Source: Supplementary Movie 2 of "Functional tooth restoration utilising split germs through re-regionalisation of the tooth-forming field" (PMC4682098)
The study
The authors dissect first molar tooth germs from the mandibles of mouse embryos at embryonic day 14.5, tie a fine nylon thread (8-0) around the mesiodistal centre of each germ, tighten it to a bottleneck, and follow later development in organ culture and after transplantation.

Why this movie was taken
It is the later of two live recordings of a ligated germ, made after 2.5 days in organ culture. Embryos come from a cross of Fucci cell-cycle reporter mice with R26-H2B-EGFP mice. As the paper describes it, red marks cells in G0/G1 and green marks nuclei in S/G2/M; H2B-EGFP is also a green nuclear label, so green may not mean S/G2/M alone. In tooth germs, signalling centres called enamel knots are made of non-dividing cells. Confocal microscopy in collagen gel; images every 35-40 min. Single panel; scale bar 100 µm at lower left; a colour bar marked Time at lower right shows progress without numbers.

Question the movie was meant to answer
How do the shape of the ligated germ and the distribution of red and green signal change, if at all, during this period of culture?

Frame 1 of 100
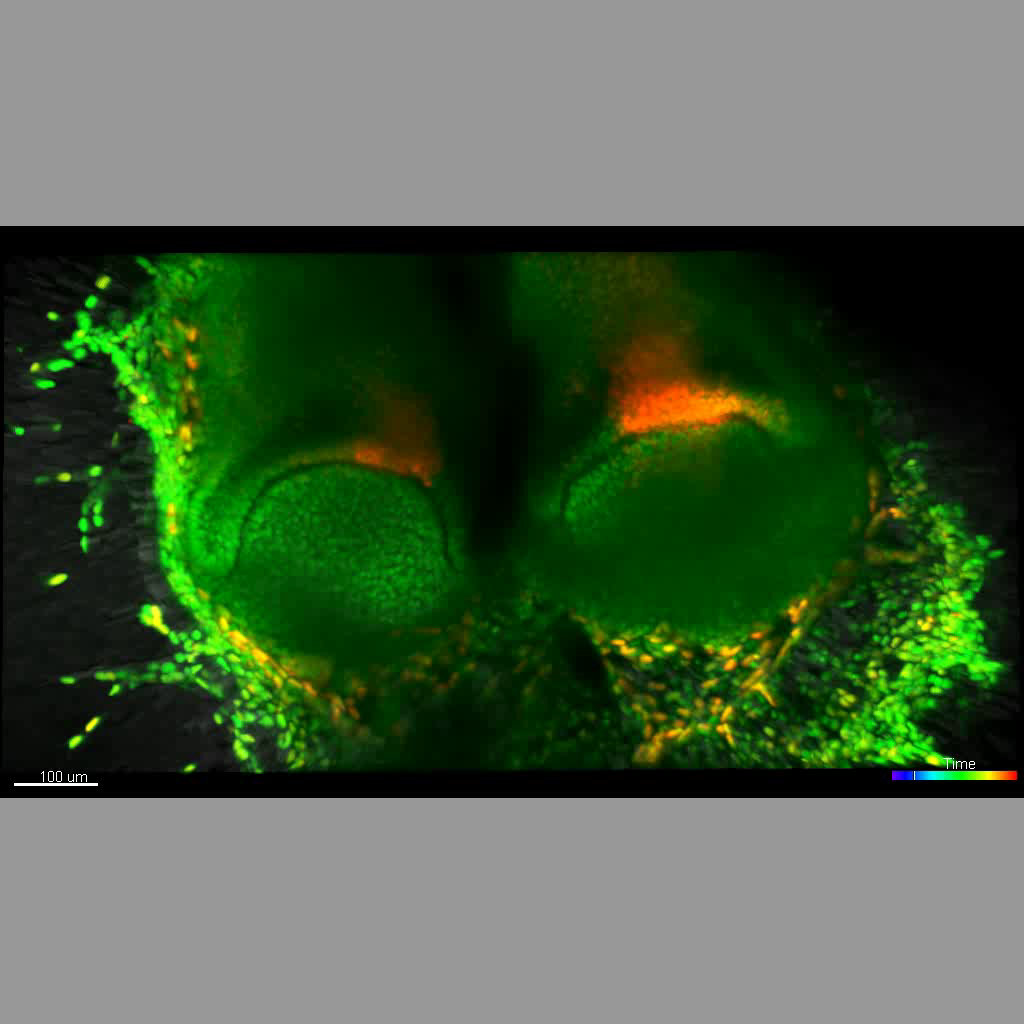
A tooth germ at this stage is an epithelial enamel organ folded over a dome of condensed mesenchyme, the dental papilla, with a mesenchymal follicle around both. Cells of the enamel knot leave the cell cycle and secrete signals such as SHH, FGFs and BMPs. In normal molars these keep the neighbouring epithelium and papilla proliferating, so the epithelium folds around the quiescent knot and cusp positions are set. Ligation tests whether a germ cut into two domains can re-pattern, each half organizing its own knot and crown.

After 2.5 days, this germ already holds two papilla domes either side of the ligated cleft. The cleft is filled by a dark band, and a dark rod about 40 µm wide lies against the base of the larger half. That fits 8-0 nylon (0.4 gauge, PMC12948097), so both are probably stretches of the thread. Each dome is capped by epithelium along a thin dark boundary, probably the basement membrane zone, and the smaller half's outer flank curls down as a cervical loop. Each half carries its own cluster of G0/G1 cells in the epithelium over its dome, broad and strong in the larger half, smaller and nearer the cleft in the other. Their position and arrest fit enamel knots, though the reporter shows cell-cycle state, not signalling. Papilla nuclei carry the other label, which H2B-EGFP prevents reading as proliferation alone. Around the germ, peripheral cells, probably follicle or other mesenchyme, extend into the collagen, some of them G0/G1-positive.

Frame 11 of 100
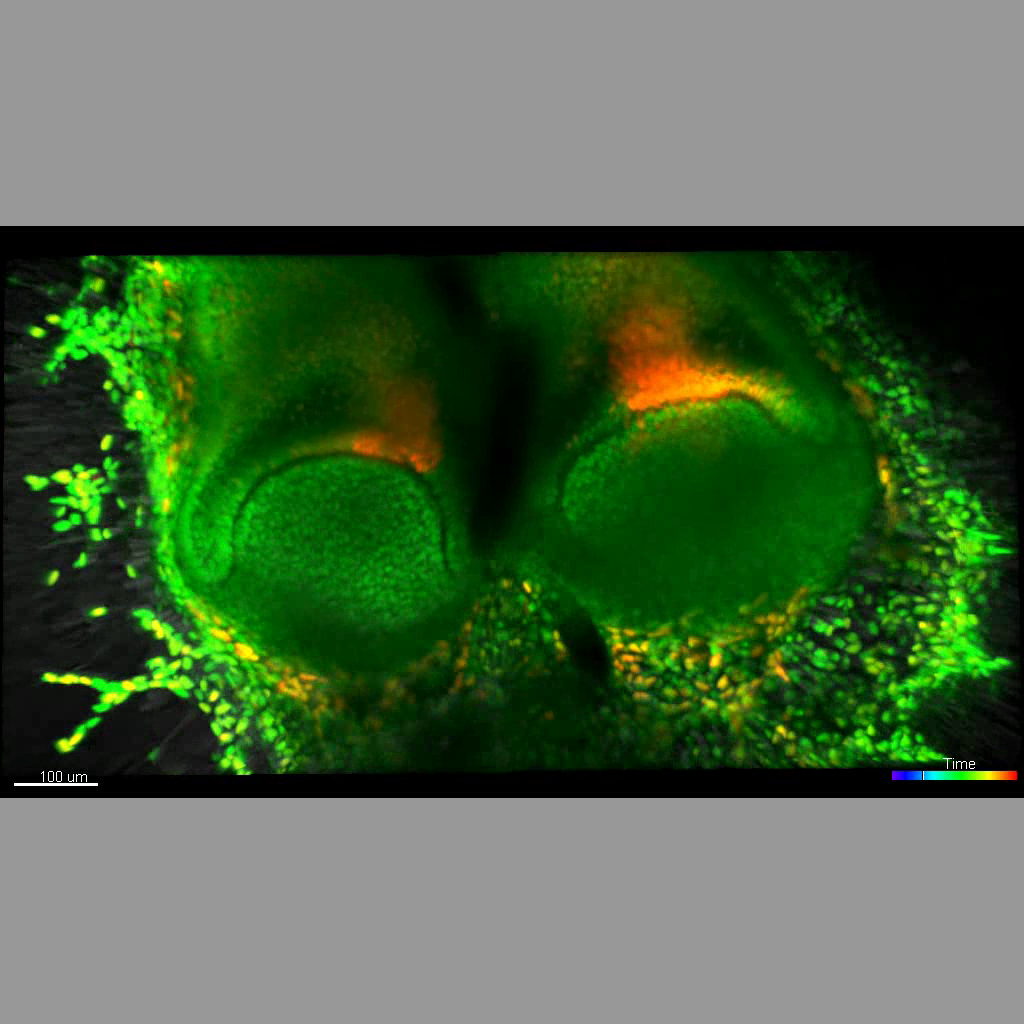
Both halves keep growing as separate crowns while their quiescent centres hold their places, as expected if each has its own stable organizer. The G0/G1 clusters stay over the same parts of their domes, with the larger half's still stronger and neither spreading across the epithelium. Both papillae rise slightly beneath them, carrying the clusters along, and the smaller dome widens a little. Its cervical loop becomes longer and thicker, curling further around the papilla's outer edge, and the larger half's outer epithelium also begins to bend down beside its cluster. Growth on the flanks around a non-dividing cap would produce this folding, though a small shift in focal depth could contribute and divisions cannot be counted here.

Mesenchymal cells remodel faster: they populate the gap along the larger half's outer flank and the wedge below the cleft, and string into chains in the collagen, probably by migration plus division. The cleft persists, with no sign of the domes rejoining.

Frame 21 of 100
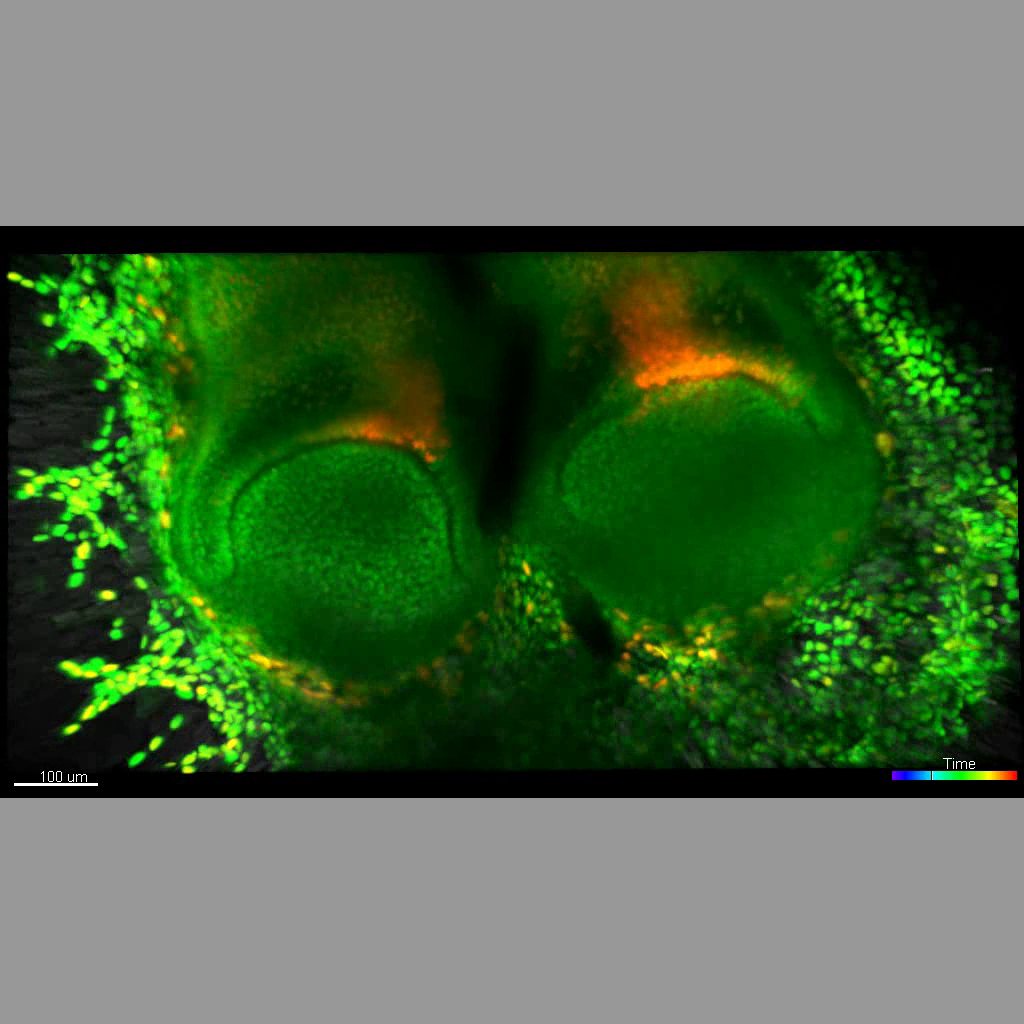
Each half goes on shaping its own crown around a quiescent centre that holds its place. The larger half's G0/G1 band rises with the dome's crest and stays sharply bounded. On its outer side the boundary between epithelium and papilla now runs further down the flank, supporting the earlier reading that the epithelium is folding there. The smaller papilla also rises and broadens slightly, and the epithelium on its cleft side extends down and flares outward at its tip, so this half is gaining a second flank opposite its cervical loop. Flank growth around an arrested cap still fits best, although tilt or focal drift could expose more boundary.

Apart from its main cluster, the smaller half now holds a few weakly G0/G1-positive nuclei in the epithelium of its outer shoulder. They are too few and faint to call a second centre; scattered cells pausing in G1 would look the same.

The surrounding mesenchyme changes most. Cells thicken the layer outside the larger half and spread outward through the collagen, while the G0/G1-positive population under its papilla shrinks to a patch beside the cleft and a thin rim. Those cells may have re-entered the cycle or left the focal plane; dimming nearby makes the latter plausible.

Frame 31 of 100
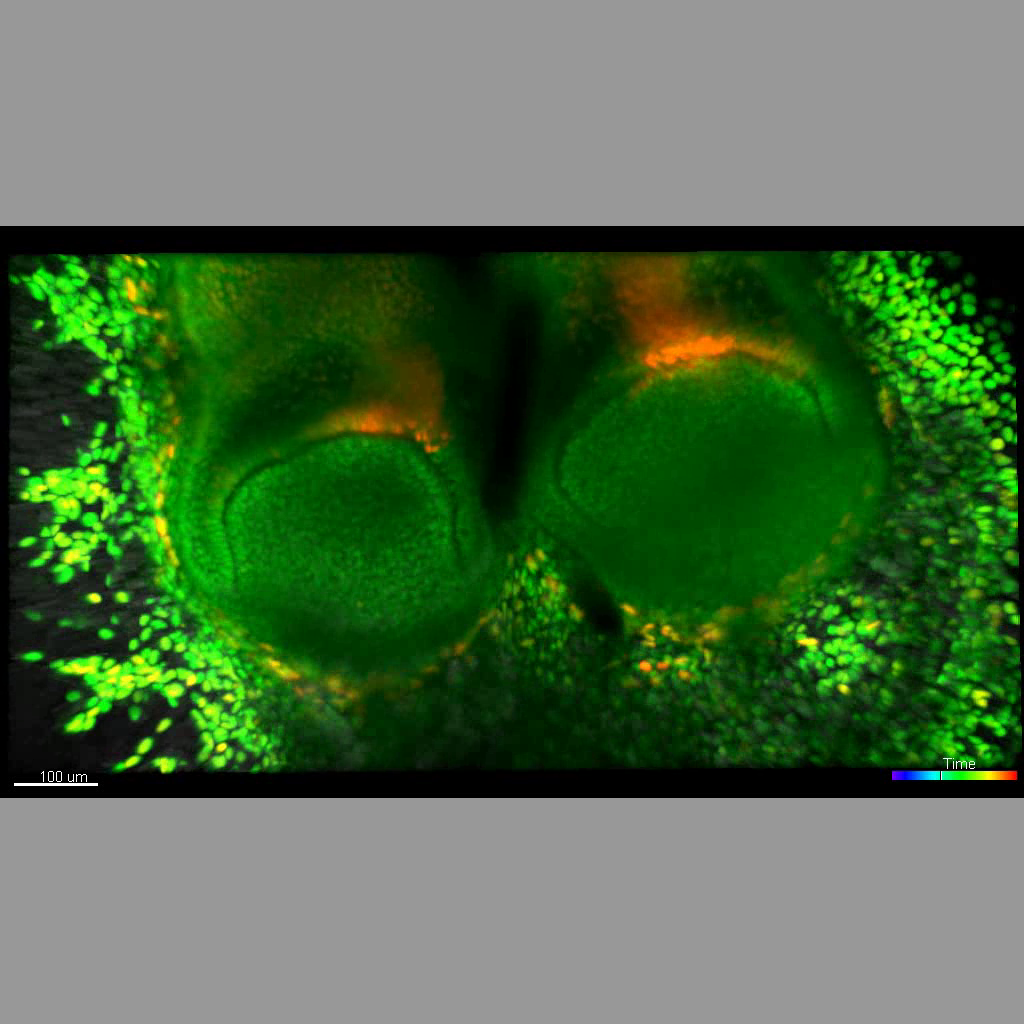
The smaller half begins to collect a second group of quiescent cells. The few G0/G1-positive nuclei in its outer shoulder become a small patch, about three times larger in area but still faint, while the main cluster stays over the crest. The papilla outline between the two flattens by only a few micrometres, so any change of form is barely begun. This could be an early second signalling site, but epithelial cells pausing or differentiating in G1 would look alike.

Both crowns continue to fold separately. The larger papilla rises, lifting its G0/G1 band with it, while the epithelium–papilla boundary runs slightly further down the outer flank and becomes traceable down the cleft side too. The smaller papilla broadens and rises slightly, and its outer cervical loop straightens downward rather than curling further. Growth in the flanks and papillae is likely, though a drifting optical section could also reveal boundary.

G0/G1-positive cells now form a thin, interrupted layer hugging the larger half's outer and lower margin, many elongated along its surface, as expected of dental follicle cells flattening around a growing germ. The earlier thinning of this population therefore need not mean cell-cycle re-entry; rearrangement or changing focus could account for much of it. Nearby mesenchymal cells gather into a denser cluster below that margin, and the cleft persists.

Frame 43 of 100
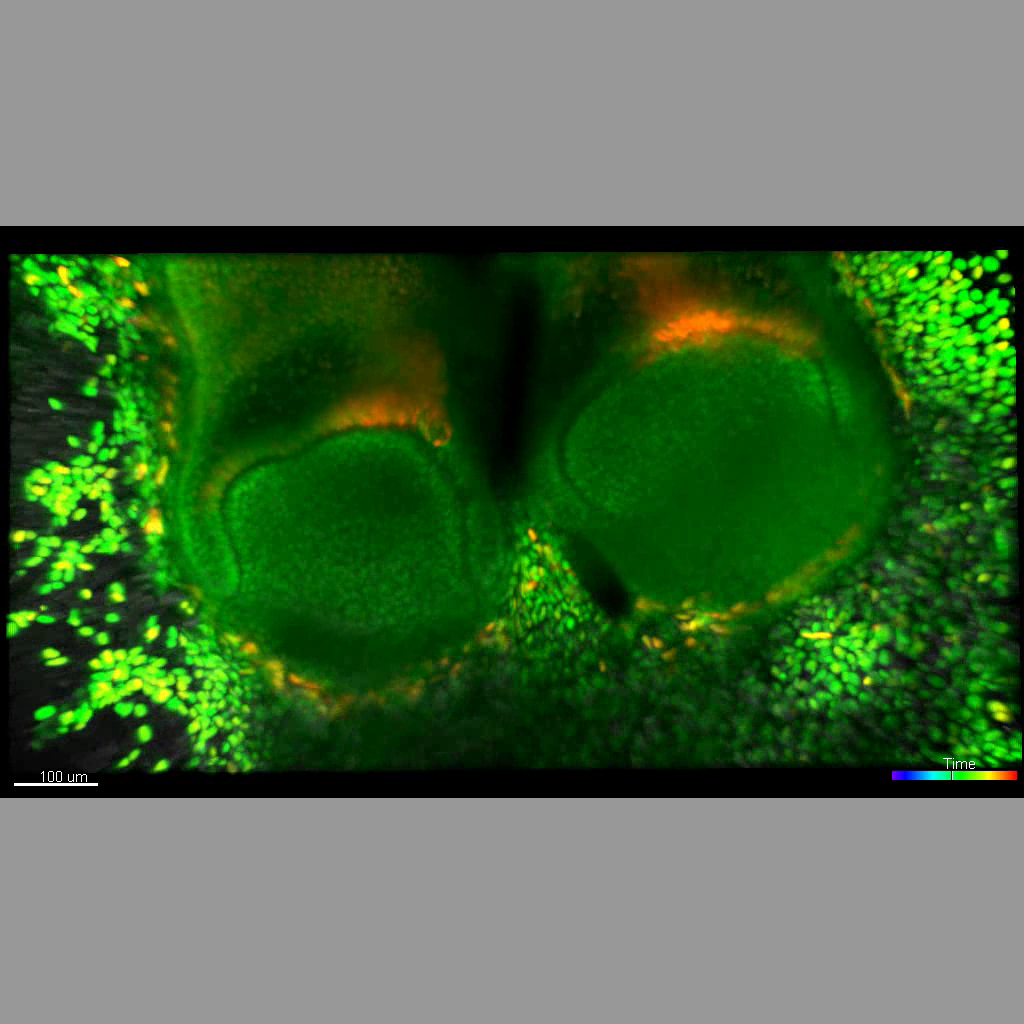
The smaller crown is now changing form as well as size. Its papilla has a crest under the G0/G1 cluster and a lower outer shoulder, with a shallow dip of about 9 µm in the epithelium between them. Beside the shoulder, the outer cervical loop lengthens and thickens into a distinct fold. The G0/G1 patch over the shoulder grows and becomes nearly twice as bright, still far weaker than the crest cluster, which keeps its strength and place. In normal molars, secondary knots mark new cusps, so this could be an early second cusp site; a focus change alone would hardly strengthen one patch and leave the other steady, but differentiating epithelium could also arrest.

At the cleft-side end of the crest cluster, G0/G1-positive cells arrange into a ring some 40 µm across around an unlabelled centre. It may be a small epithelial rosette or a cavity; nothing here identifies it.

The larger half continues as before: its papilla rises with a still-strong cap, and its outer flank boundary extends slightly. Elongated G0/G1-positive cells form a more continuous lining along its lower outer margin, while the loose patch below it thins, supporting rearrangement of follicle cells. Mesenchyme packs the wedge below the cleft. Just above it, labelled tissue runs continuously from one half to the other under the dark band's blunt end, so the germ is probably pinched to a bottleneck rather than severed.

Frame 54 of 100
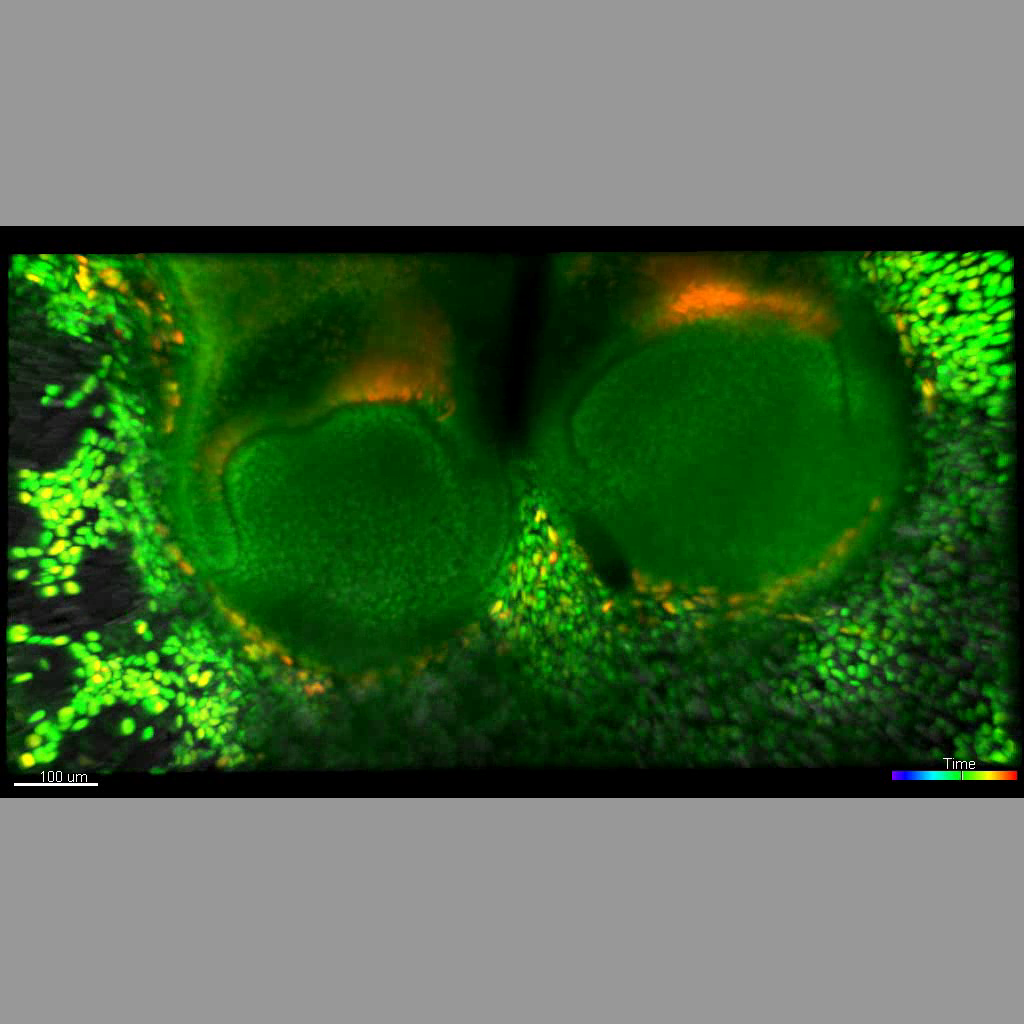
The two crowns hold their separate patterns, and the smaller one strengthens its two-level profile: the dip between crest and outer shoulder deepens slightly, and the G0/G1 signal in the shoulder epithelium is clearer. Persistence makes a focus flicker less likely, but a second knot remains a guess, since differentiating epithelium could also arrest. Its outer cervical loop barely lengthens, while its cleft side bulges outward and the flank boundary there blurs, through growth or a changing optical section. The ring of G0/G1 cells at the cleft end of the crest cluster opens to a faint arc, so it was transient in this section. The larger half keeps its strong cap, and its outer flank boundary shifts modestly outward.

Both papillae, their lower margins and the thread-like rod beside the larger half all move up together by about 25–30 µm, so over this interval the germ is mostly being displaced, and the crests' rise says little about papilla growth.

Mesenchyme follows into the wedge below the cleft, where G0/G1-positive cells become more numerous. Cells in the collagen gather into compact strands and clumps, leaving gaps, probably through adhesion and traction.

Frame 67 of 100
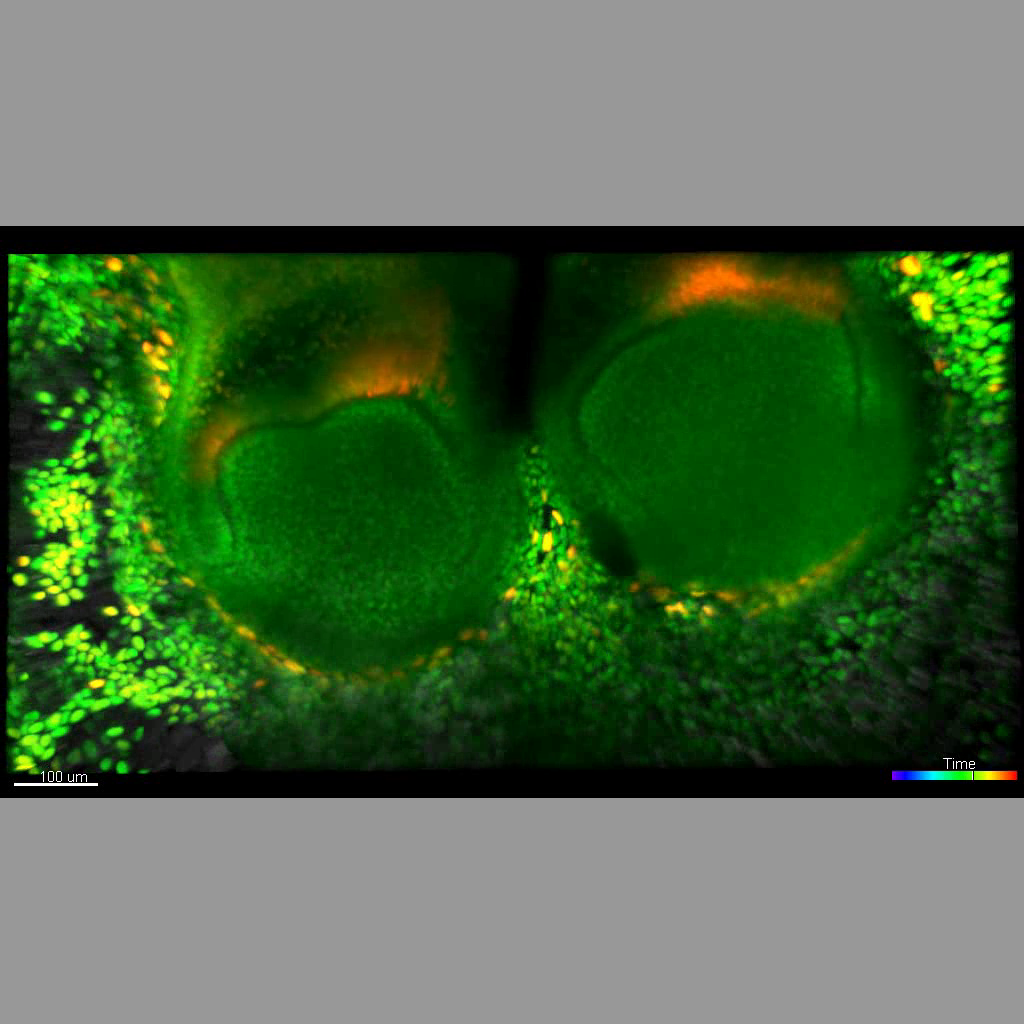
The smaller crown now maintains two separate quiescent sites. G0/G1 signal at its outer shoulder has strengthened by about half while the original crest cluster remains, with the dip between them weakly labelled and slightly deeper. This persistence strengthens the second-cusp reading, although a knot would need confirming by signalling markers such as Shh or Fgf4. The papilla bulges slightly outward beneath the shoulder, making its boundary with the cervical loop more sinuous; the loop itself does not clearly lengthen.

The larger half still has one cap, strongest over the crest and weaker toward its outer shoulder. Its outer flank boundary moves outward, and its cleft-side boundary can be followed further down, consistent with continued folding, though focus may contribute.

Along the smaller half's lower margin, patchy G0/G1-positive cells align into a thin, nearly continuous lining, as its neighbour's did, probably follicle cells flattening against the germ. Mesenchyme pushes a narrow tongue higher between the halves, where G0/G1-positive cells border small gaps of unknown nature. Labelled tissue still bridges the halves above the tongue's tip, so they are partly wrapped rather than fully enclosed.

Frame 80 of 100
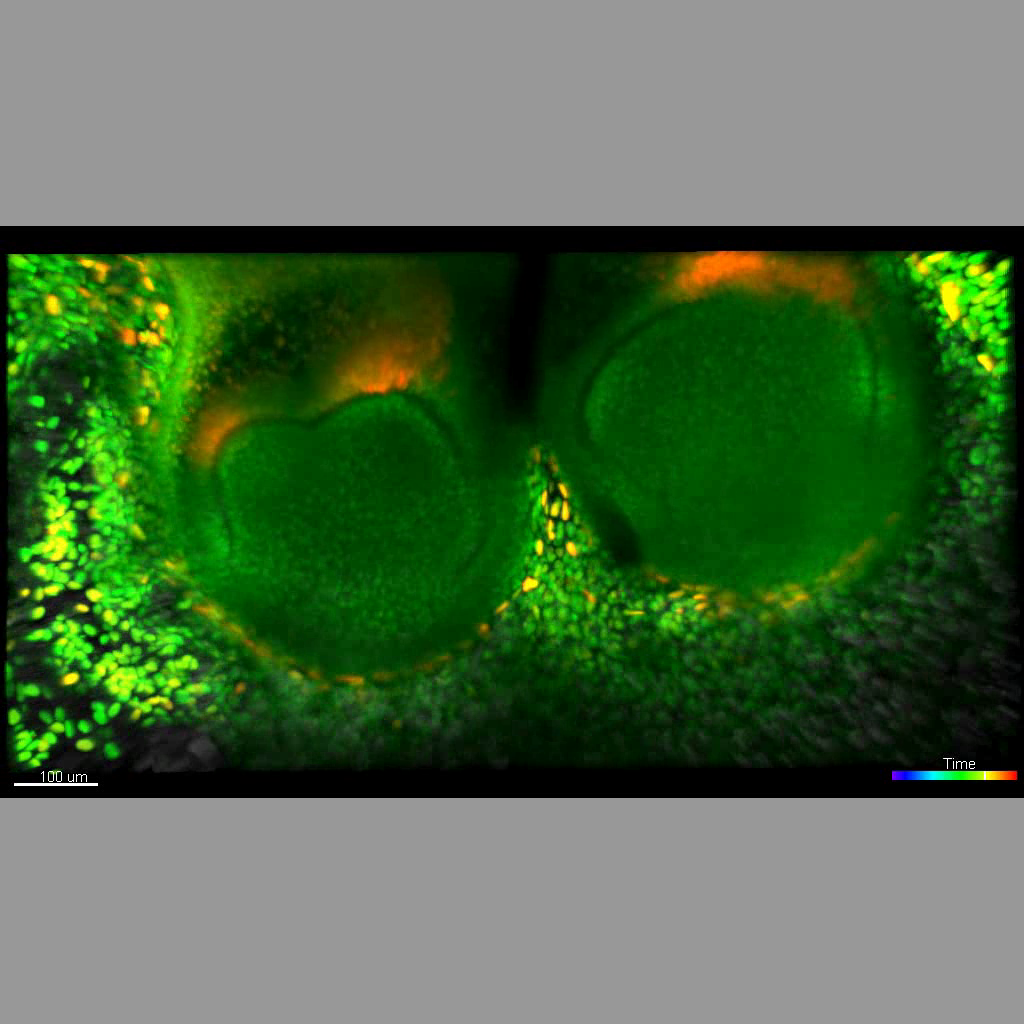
The smaller crown is dividing its surface into two cusp-like lobes, each beneath its own quiescent epithelium. The outer shoulder rounds up and the dip deepens into a notch of nearly 20 µm, while the shoulder's G0/G1 signal strengthens by about a third and the notch stays nearly unlabelled. Arrested epithelium at two peaks with a valley between is the arrangement expected of cusp-forming knots; in a patterning model of molars, a new knot must form outside the inhibitory field of existing ones (PMC2912281). Signal and shape now change together, favouring the secondary-knot reading over a focus effect, though differentiation could also arrest these cells. What bends the epithelium is not shown: in cultured bell-stage molars the valley deepens even when proliferation is blocked, and papilla tension helps hold the shape (PMC12079774).

The larger papilla broadens and its crest rises while its lower margin barely moves, so this interval shows some real enlargement rather than displacement alone. Its cap is still continuous, strong over the crest and weaker outward, but is partly cut off by the field's edge.

More G0/G1-positive cells occupy the tongue between the halves, elongated along its axis, probably migrating upward under confinement. In the collagen beside the smaller half, compact clumps loosen and cells fill in toward the germ, reversing some of the earlier clustering.

